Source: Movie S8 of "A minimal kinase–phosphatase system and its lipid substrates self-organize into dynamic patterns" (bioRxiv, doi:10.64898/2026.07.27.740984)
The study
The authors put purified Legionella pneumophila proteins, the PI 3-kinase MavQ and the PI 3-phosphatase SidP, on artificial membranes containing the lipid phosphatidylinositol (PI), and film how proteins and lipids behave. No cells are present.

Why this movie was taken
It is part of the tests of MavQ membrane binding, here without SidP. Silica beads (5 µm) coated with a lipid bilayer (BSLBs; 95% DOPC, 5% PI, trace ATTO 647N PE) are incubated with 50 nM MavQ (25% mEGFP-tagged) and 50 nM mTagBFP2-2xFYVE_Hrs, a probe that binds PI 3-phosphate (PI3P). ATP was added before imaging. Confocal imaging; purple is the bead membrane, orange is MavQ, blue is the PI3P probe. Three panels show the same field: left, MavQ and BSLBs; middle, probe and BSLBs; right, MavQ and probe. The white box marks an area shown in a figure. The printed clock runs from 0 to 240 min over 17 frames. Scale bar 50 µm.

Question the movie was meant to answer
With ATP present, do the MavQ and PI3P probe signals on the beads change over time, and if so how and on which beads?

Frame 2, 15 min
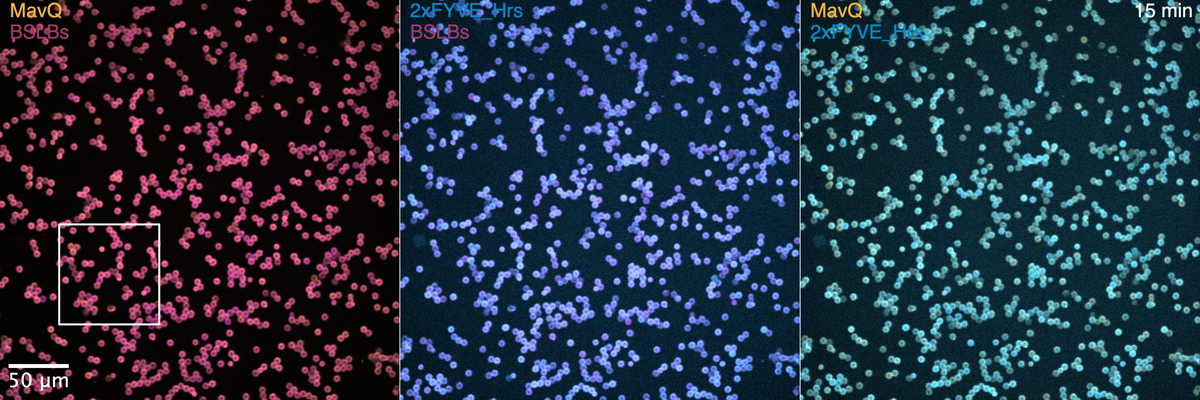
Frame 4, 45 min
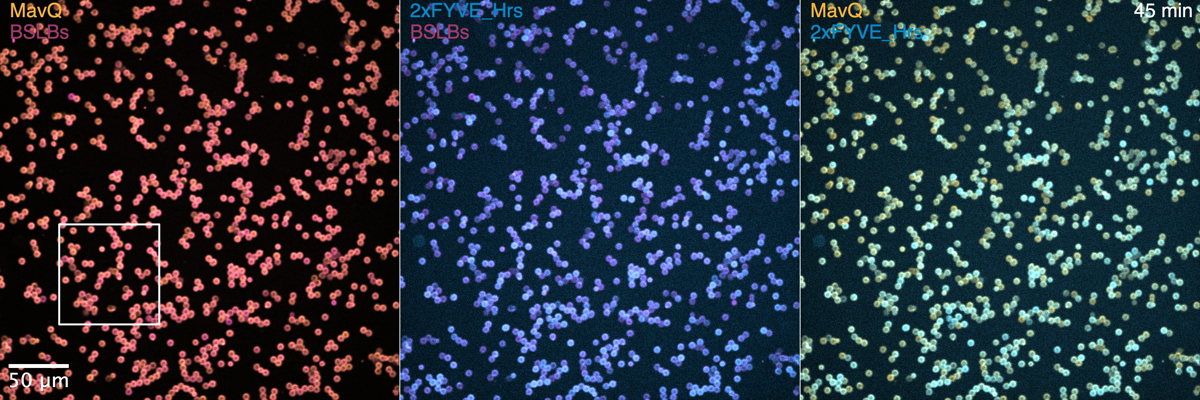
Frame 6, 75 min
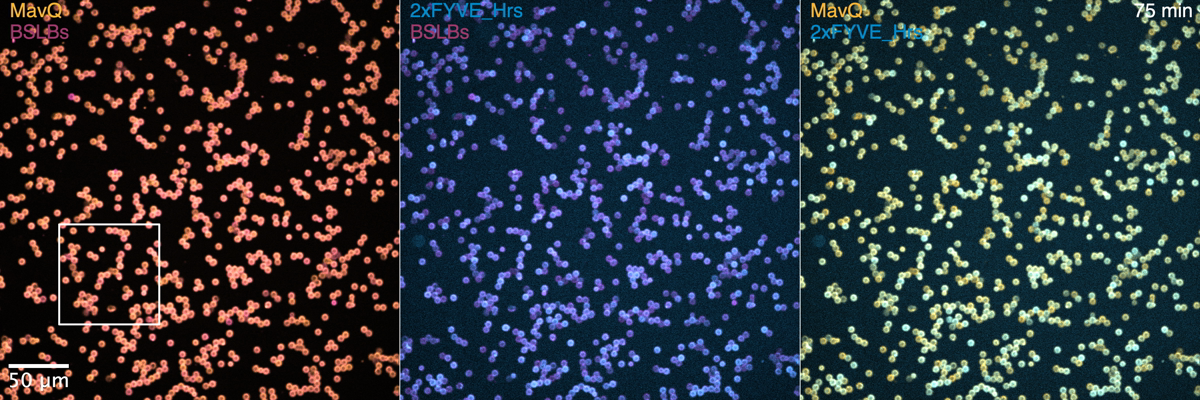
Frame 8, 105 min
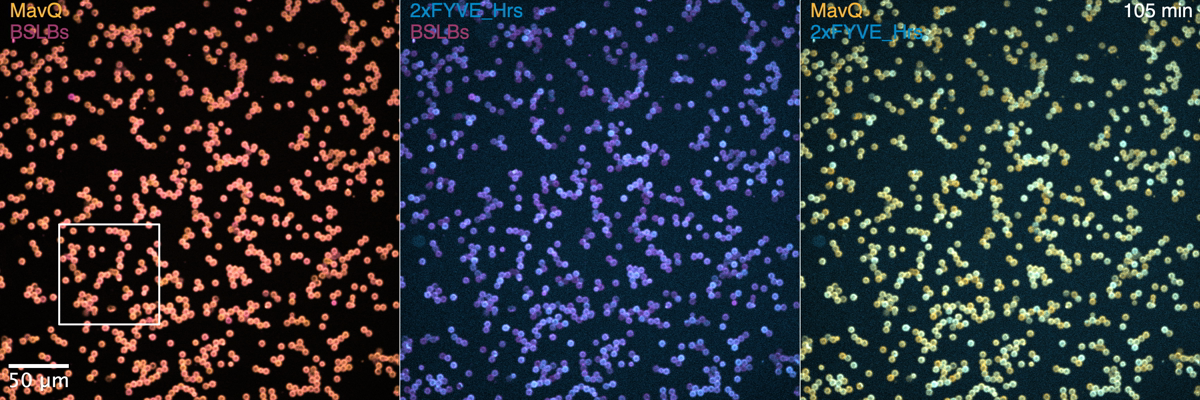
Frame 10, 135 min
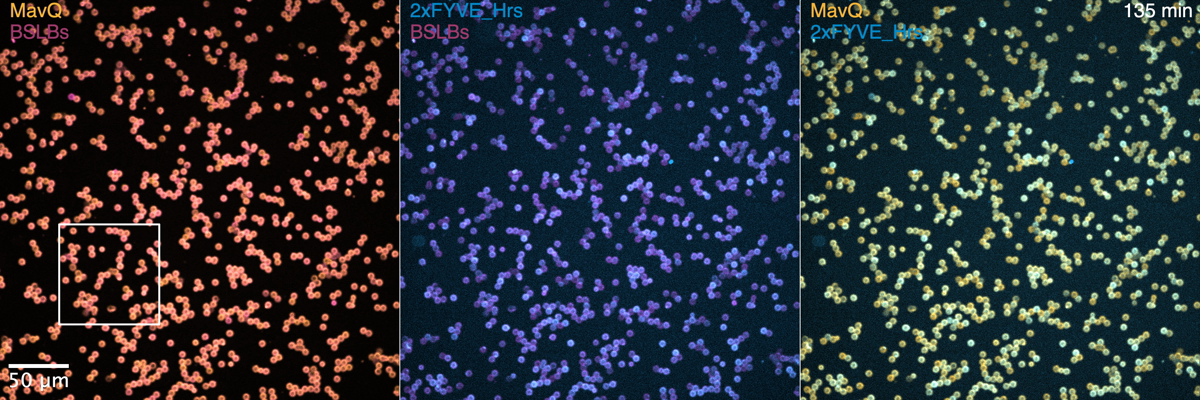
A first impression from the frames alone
The PI3P probe peaks at about 15 min and then declines while MavQ keeps loading until about 90 min. Frames: probe rims are brightest around 15 min. In the MavQ/probe panel nearly every bead then shifts from probe-rich to MavQ-rich while the lipid dye stays steady. Established: no SidP is present, so enzymatic PI3P loss is not expected. Inference: accumulating or rearranging MavQ may mask PI3P from FYVE or crowd it off. If so, an FYVE readout would under-report PI3P wherever MavQ is dense, which matters for reading any later kinase/phosphatase experiment. Bead by bead, MavQ gain predicts probe loss only weakly, and earlier notes say probe and MavQ stay high together with AMPPNP. Bleaching, probe inactivation or a slow change in MavQ state are therefore real alternatives.

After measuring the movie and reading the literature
PI3P probe fades while its kinase stays bound
In one movie of beads on which a bacterial enzyme makes the lipid PI3P, the PI3P sensor fell well below its own peak on 224 of 244 tracked beads while the enzyme kept building up until about 90 minutes; the cause was not tested.

MavQ makes PI3P and also binds it. Movie S8 shows kinase and PI3P sensor on beads with ATP and no phosphatase. What caused the behaviour below could not be tested on these files: there is no well imaged only at the ends, no MavQ added to preloaded PI3P beads, and no chemical PI3P measurement.

What is seen, in one movie: of 244 beads followed throughout, 223 reach their sensor peak at 15 or 30 min and 224 end below 70% of that peak. MavQ peaks at 90 min in 172. Median sensor is 65% of its 15-min value at 90 min and 36% at 240 min; MavQ doubles by 90 min, then loses a quarter. The panel without MavQ colour shows the same fall. The membrane dye also drops about 20%, and a background step shared by three movies may add to the fall around 75-120 min.

The closest control is AMPPNP, movie S10. About 12 of 229 loaded beads fall below 70% of peak. Its 32 early-loading beads fill with MavQ first, then gain sensor from 62 to 145 at nearly constant MavQ. The two movies appear to share one imaging run, because drift and background fluctuations match; the paper does not say so. Dense MavQ alone therefore does not expel or quench the sensor, and uniform bleaching is less likely. It is not excluded: PI3P synthesis may hide bleaching in S10, and 14 beads with stuck sensor in S9 dimmed early.

My leading inference, at about 35%, is competition for limited PI3P: I estimate about 1.8 pmol exposed PI against 5 pmol of each protein, and beads with more MavQ at matched starting sensor lost more (partial r = -0.48). Several measurements go against it. MavQ gain goes with less loss, raw r = +0.17 and partial r = +0.23. MavQ tertiles reach the same sensor level at 90 min. The cross-bead relation is near zero at 45-150 min. After 90 min both proteins fall, where competition predicts recovery. An ATP-linked loss of accessible PI3P, or bleaching, is nearly as likely.

Of the figures opened (2, S5, S6), Fig. 2E plots MavQ over time and Fig. 2A shows the sensor at 2 h only; I found no sensor time course or comment on its fall. Sensor-effector competition is known (PMC11812570). What remains new is the time course. It warns that FYVE intensity in this ATP bead assay may not track PI3P amount.

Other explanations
A. Photobleaching, probe ageing or illumination change (about 25%). Against: S8, S9 and S10 share drift and background fluctuations (r 0.78-0.90), so probably one run with equal exposure (inference, not stated); in S10, 32 early-loading beads rise from 62 (30 min) to 145 (240 min). For: 14 defect beads in S9 dimmed from 17 to 7 in 45 min with MavQ steady around 75 (chosen for being bright at 0 min, so regression to the mean contributes); continuing PI3P synthesis could hide bleaching in S10; background step of item 5. Newcomer test in S8: 0.92 vs 0.82 probe/membrane at 120 min (n 18 vs 239) and 0.51 vs 0.48 at 240 (n 30 vs 194), slightly in favour, but many newcomers are re-detections.
B. ATP-linked loss of accessible PI3P or changed MavQ/lipid state (about 25%). For: fits the fall of both proteins after 90 min and absence in AMPPNP. Against: no chemical evidence in anything I read.
C. FRET or steric masking by MavQ density alone (about 8%). Against: 32 early AMPPNP beads gain probe (62 to 145) as MavQ goes 144 to 124; no probe recovery in S8 as MavQ leaves; with SidP, probe stays with MavQ in S11 (r 0.72 to 0.95) and S13 (about 0.9), more weakly in S17 (0.2-0.6). For: in S11 the probe/MavQ contrast ratio drifts from 0.26 to 0.21.
D. Depletion or transfer of probe (about 7%). In view, total bead probe falls from 24.2 to 10.4, so no transfer within the field; transfer to beads, walls or aggregates outside it is untested. 15/244 late risers exist, some with stuck bright particles.

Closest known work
Nearest, opened: PMC11812570. Lipid biosensors compete with AKT1 for scarce PIP3 in cells. Same principle (sensor and effector share limited headgroups); differs in direction (sensor displaces effector there), lipid and setting. New here: the unreported time course of a PI3P probe falling on 224/244 beads in one ATP movie; that competition causes it is not shown.
PMC13483921 (source preprint, opened by DOI): same movie; MavQ kinetics plotted, probe kinetics not.
PMC11405805 (opened at passages): PIP5K binds its product while a second sensor reports it; no sensor decline in the passages read.
PMC13711679 (opened at passages): assigns conversion of PI3P to PI(3,4)P2 to LepB, not MavQ.
PMC9470164: not opened, abstract opening only.
The original 2021 MavQ papers were not found in the searchable set.

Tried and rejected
Unmixing leak and clipping: rejected by the middle-panel check. Focus, drift or membrane loss: dye changes 20%, drift 2-3 px; too small for a 64% fall. Uniform background fall: about 10%, contributes at most part, but camera offset is unknown. MavQ density alone: opposed by S10. Transfer within the field: rejected. Newcomer test for bleaching: inconclusive. Membrane-free spot counter: dominated by bead rims, not used. Absolute probe levels in S8 and S10 not compared, because display offsets differ (background 43-48 vs 10).

